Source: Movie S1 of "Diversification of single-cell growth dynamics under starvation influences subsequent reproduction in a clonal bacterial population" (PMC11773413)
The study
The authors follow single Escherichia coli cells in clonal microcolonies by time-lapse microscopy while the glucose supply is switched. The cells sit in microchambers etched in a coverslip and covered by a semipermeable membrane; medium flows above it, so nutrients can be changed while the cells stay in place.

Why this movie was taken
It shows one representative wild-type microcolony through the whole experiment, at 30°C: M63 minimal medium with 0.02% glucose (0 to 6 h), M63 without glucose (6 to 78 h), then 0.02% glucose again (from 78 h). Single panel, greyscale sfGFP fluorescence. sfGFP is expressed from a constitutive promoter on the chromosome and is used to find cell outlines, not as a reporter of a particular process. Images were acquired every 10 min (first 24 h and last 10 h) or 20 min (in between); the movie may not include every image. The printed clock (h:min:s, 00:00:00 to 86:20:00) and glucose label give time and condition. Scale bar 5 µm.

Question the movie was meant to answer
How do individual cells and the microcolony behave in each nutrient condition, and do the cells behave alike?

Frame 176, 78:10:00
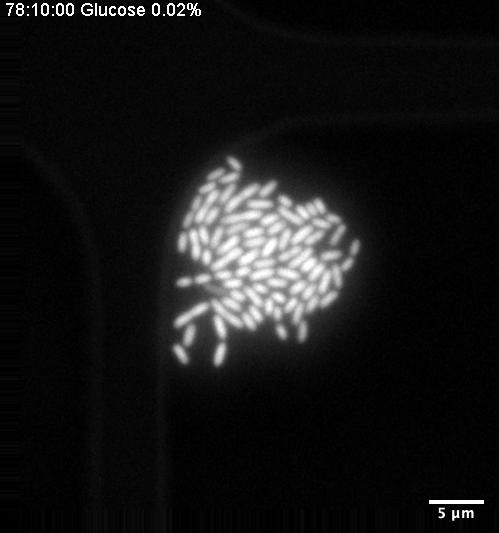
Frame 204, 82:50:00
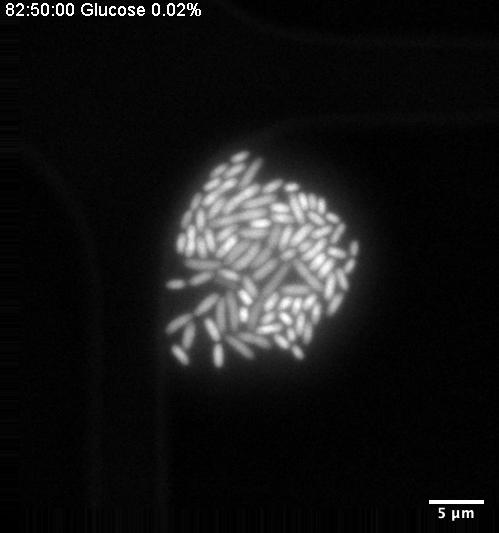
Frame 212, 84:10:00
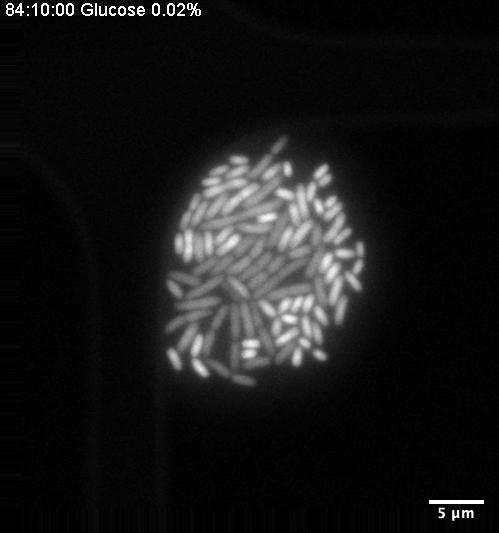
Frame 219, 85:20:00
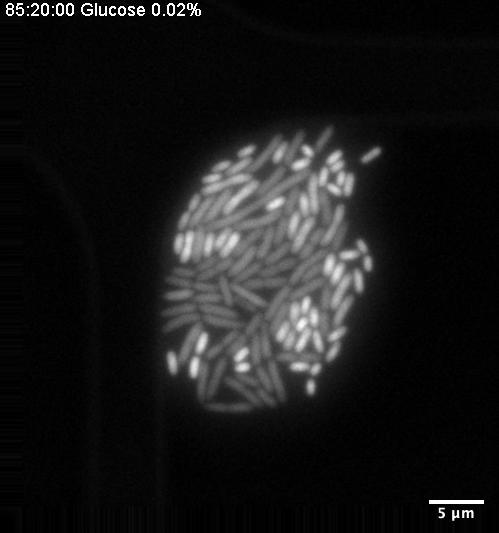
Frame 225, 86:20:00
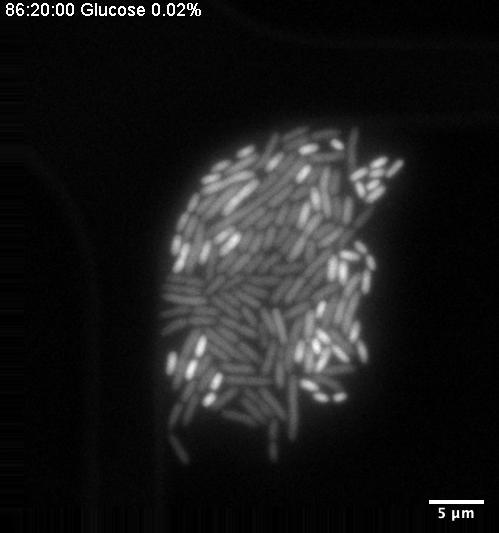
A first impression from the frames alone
One clone restarts as a broad, nearly switch-like distribution of lags. Glucose returns at 78 h, yet clear elongation starts only around 80:30-81:20, further cells join over the next hours, and roughly a quarter of about 120 cells are still short and bright at 86:20. Two clearly measured wakers lengthen about 60% in 80 min, close to the fed doubling time. This suggests cells differ mainly in when they restart rather than in how fast they grow afterwards. Bright idle cells touch growing ones, so glucose access alone is a poor explanation. Retained sfGFP cannot separate dormant from dead.

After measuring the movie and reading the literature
Starved sister cells restart at different times
When sugar returned after three days of starvation, genetically identical bacteria in one filmed colony restarted hours apart and at least 22 of 76 tracked cells barely grew in eight hours, which the source paper already reports.

Two tests the claim needs cannot be run: the movie has no viability stain and stops about 8 h after refeeding, so cells that look idle may be late, dormant or dead. A third came out against it: this movie does not show that timing outweighs growth rate.

What is seen is clear. In one colony starved for 72 h I segmented 91 starters, not about 120, and 76 gave clean tracks. Sustained 15% growth begins between 2.0 and 7.7 h after glucose returns, in 51 of 76. By the end 22 of 76 have grown less than 15%, 20 lie between 1.15- and 1.5-fold, and 34 have grown at least 1.5-fold. Counting every excluded lineage either way leaves 22-37 of 91 below 1.15. Dilution of stored sfGFP ranks the lineages as area does (Spearman 0.91).

'Nearly switch-like' is too strong. Folds form a continuum and growth accelerates over a median 0.64 h. Among 34 regrowers rate varies as much as lag (CV 0.27 and 0.26), and ln fold follows rate (R2 0.65) at least as well as growing time (0.42), a difference not resolved from zero. Tracking error inflates the rate spread. Regrowers do approach the fed rate of 0.28-0.30 per h: estimates run from 0.24 to 0.33 depending on method.

Poor glucose access is unlikely, since rim lineages regrow less than inner ones (6 of 26 against 28 of 50), with the same sign in Movie S2. The rim effect vanishes within ancestor groups (r=0.006), though that test is weak. Kin matter at matched distance: 47 of 66 lineages resemble their closest kin more than an equally distant non-kin lineage (p=0.0002). What kin share is untested.

After one day of starvation 39 of 40 starters reached 1.25-fold within about 6.2 h. One movie per condition cannot prove that starvation length is the cause. In the fadE movie one edge group regrows, by eye.

The source paper reports all of this on 815 starters: spread lags, recovery rates like fed rates, a rank correlation of 0.981 between 1/lag and progeny (Fig. S7), kinship (Figs 4, S13) and no effect of spatial proximity (Fig. S14). Delayed and non-growing classes are also known from stationary-phase E. coli (PMC8858994). Nothing is left as new.

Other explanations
1. Unequal glucose access. For: depth from the edge correlates with fold, rho 0.49, and 0.51 in Movie S2. Against: the sign is opposite to poor access in the interior; 6/26 outer against 28/50 inner lineages regrow at least 1.5-fold, p=0.008. Glucose was not measured. 0.04.
2. Death of a substantial part of the idle cells. For: no regrowth in the window, no stain. Against: 20/76 are intermediate, and the paper does not exclude later regrowth. Cannot be tested; 0.4; compatible with the main explanation.
3. Continuous slow acceleration with no true lag. For: gradual onset, continuum of folds; a piecewise fit beats a quadratic in only about 62% of fitted lineages. Against: piecewise beats a single exponential in all of them, and 22/76 hardly change. 0.1 as the whole story, likely as a part.
4. Imaging or tracking artefact as the whole pattern. For: tracks fail in 15/91. Against: area and dilution agree; bright and dim cells lie side by side; even worst-case bounds leave both classes. 0.01.
5. Edge position sets restart. For: the edge correlations above; non-kin lineages within 45 upsampled pixels are slightly more alike than those beyond 150 (mean difference 0.53 against 0.63, a check, not tested for significance). Against: within ancestor groups r=0.006 (low power as kin share position), and in Movie S3 the regrowers are at an edge. 0.08.

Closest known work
PMC11773413 (source; opened, most of the text and main figures): the same movie and the same claim, measured in 40 colonies. Differs only in defining lag by first division rather than elongation. Nothing of the finding is left as new.
PMC8858994 (opened, passages): stationary-phase E. coli on fresh LB pads split into immediate, delayed and non-growing cells; delayed cells accelerate alike once started. Differs in medium and starvation format; links delay to protein damage.
PMC4822139 (opened, passages): heterogeneous growth resumption with memory of stationary-phase entry, by flow cytometry. There, 3-day glycerol-grown cells restart homogeneously on glucose, unlike here.
PMC7738171 and PMC4299493 (not opened, search text only): bimodal lags or two subpopulations after carbon-source shifts; different trigger.

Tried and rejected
Early segmentation settings found halo objects or only 14-19 isolated cells. A first lineage run lost 28 of 91 lineages; one run returned no output. The final run lost 5, and 15 of 91 were excluded for loss or jumps; the excluded include apparent regrowers (folds 2.4-5.8 in five) and lost cells. Late packing lowers the area of dim cells, so regrower fold and rate are approximate.
Initial length (rho 0.03) and area (rho -0.08) do not predict regrowth; brightness does (rho 0.48) but is confounded with interior haze. Nearest-neighbour similarity is 0.49 (permutation p below 0.001), which by itself cannot separate kin from space; the distance-matched test favours kin. The edge effect was rejected as an independent finding. My earlier statement that all 40 Movie S2 starters reached 1.25-fold was wrong: 39 of 40 did. Movie S3 was not tracked.

